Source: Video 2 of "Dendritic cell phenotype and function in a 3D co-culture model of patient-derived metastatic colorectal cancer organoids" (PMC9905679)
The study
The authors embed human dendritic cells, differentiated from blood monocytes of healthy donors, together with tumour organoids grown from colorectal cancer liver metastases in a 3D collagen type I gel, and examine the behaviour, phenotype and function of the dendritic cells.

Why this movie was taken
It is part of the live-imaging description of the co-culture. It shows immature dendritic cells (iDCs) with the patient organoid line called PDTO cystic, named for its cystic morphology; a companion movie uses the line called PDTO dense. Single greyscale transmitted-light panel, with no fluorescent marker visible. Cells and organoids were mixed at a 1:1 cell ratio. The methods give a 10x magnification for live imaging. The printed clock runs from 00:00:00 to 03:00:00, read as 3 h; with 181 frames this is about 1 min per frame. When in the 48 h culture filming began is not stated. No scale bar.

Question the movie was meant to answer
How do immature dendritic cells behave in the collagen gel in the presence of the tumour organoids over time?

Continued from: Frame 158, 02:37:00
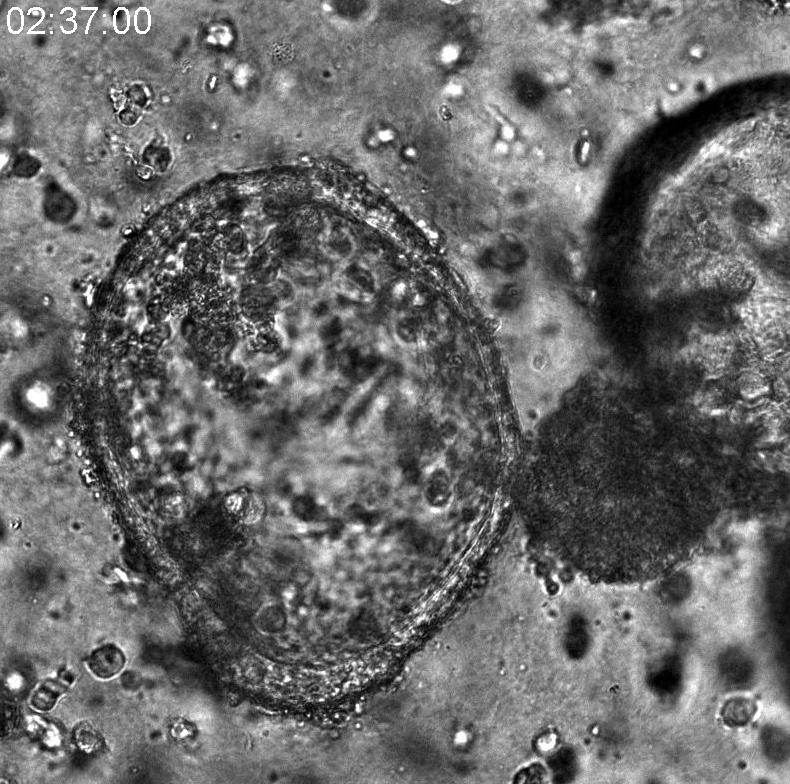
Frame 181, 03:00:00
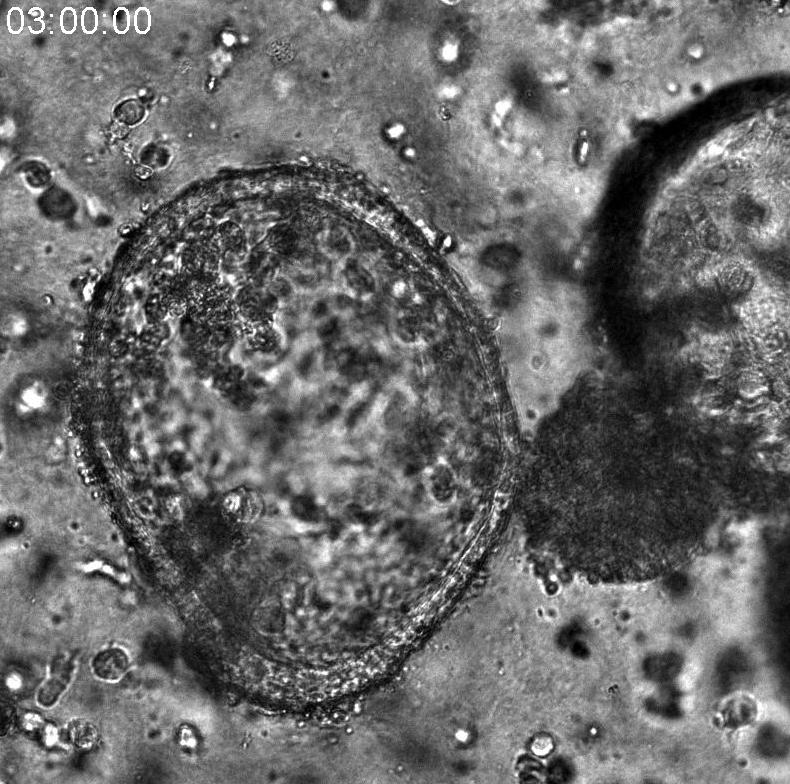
The presumed dendritic cells end the movie still active at organoid edges and with each other, with no visible entry into an organoid. At the central cyst's lower flank, a cell beside the wall grows branched processes for about ten minutes, then draws out into a narrow body extending into the gel while one end stays near the epithelium, so staying close to tumour does not immobilise it.

Above that cyst, the granular cell merges its two lobes into one smooth, round body. Its bright companion thins out over its surface and is no longer distinct by about 02:54; crawling across it, moving out of focus or being taken up would look alike here. From about 02:56 a granular lobe grows from the cell's lower side toward the beaded strand, which has stayed beside the round neighbour throughout. This is a second approach to the same strand, not the return of a lost one.

At the second cyst, one bright body stays at the rim while the other is gone by about 02:49. From about 02:45 a dark protrusion swells out of the rim roughly one cell diameter from where the first visitor vanished; a hidden cell re-emerging would explain it, but its identity is unknown.

Beneath the opaque body, one blurred mass becomes lobed within four minutes and another later, either single cells reshaping or overlapping cells separating. In the lower gel, the segmented cell lengthens without bridging to its neighbour. Reversible probing outweighs sustained travel in most cells, and attraction to the tumour remains unproven.

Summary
Tumour epithelium forms walls around fluid-filled cysts in a collagen gel, through which single cells, presumably mostly immature dendritic cells, probe and occasionally crawl. Early on (00:00–00:22), most cells extend and withdraw ruffles almost in place. From 00:22 to 01:09 one cell points a process at the second cyst, creeps to its rim and fades into the refracting wall. Another, tied to the central cyst by a thin process until about 00:45, leaves by 01:25, stretches to the second cyst by 01:55 and spreads along its rim by 02:37. A third, above the central cyst, leaves a bright companion, crawls about three cell diameters to a strand beside a round neighbour by 01:41, then turns back and meets the companion again by 02:37. A cell on the central cyst's flank squeezes through an hourglass shape (00:22–00:37), flattens against the wall by 01:41 and probably rounds up again by 02:14. Many others cycle out of step without much travel. In other work, immature dendritic cells alternate between moving and capturing antigen because the two compete for myosin II (PMC4491822); the stop-and-go seen here fits that, though no uptake is demonstrated. The central cyst's visible wall stays continuous.

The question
The movie answers partly. Presumed dendritic cells stay dynamic for three hours, mainly through local, reversible probing, with slow, intermittent travel in a few; the lower-gel cell at 01:09, 01:55 and 02:14 shows the cycling. Some approach or associate with organoids: the second cyst's first visitor (00:22 to 01:09), the bridging cell (01:55) and cells beside the central cyst, one of which left (01:09 to 01:25). The longest traveller went to another cell's strand and not to an organoid. Clear entry into an organoid is never seen, and attraction remains unproven because few cells travelled and some moved away from tumour. Without a marker, an organoid-free control or depth information, cell identity, tumour-specific effects and the fate of the cells at the rim stay open.

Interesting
The opaque organoid's upper margin, between the two cysts, is smooth at 00:00, stepped by about 01:40 and more uneven by 03:00, while its lower margin does not roughen. The tissue could be loosening locally, shedding cells or gaining attached cells. I am moderately sure of the local change, because that edge also blurs, and unsure of the cause. Test with E-cadherin and death reporters, with and without dendritic cells.

A thin strand beside the round neighbour above the central cyst is present from 00:00, is reached by a crawling cell at 01:09, loses its outer half by 01:55 and persists as a beaded row to 03:00, when the cell reaches for it again. It could be the neighbour's process, a fibre left by an earlier cell or a debris track being sampled. Its lasting presence and the repeated approach are fairly certain, its function unknown. Test with membrane and actin labels in two colours and transfer of a cytoplasmic dye.

Two cells reach the second cyst's rim: one fades into it by about 01:05, the other spreads along it by 02:37. A process, then a dark protrusion, later appears near where the first was lost (02:34 onward). They could be crawling along the surface, entering the wall or following shared collagen tracks. The approaches are clear, the fate is not. Test with labelled dendritic cells, confocal depth stacks and collagen reflection imaging.

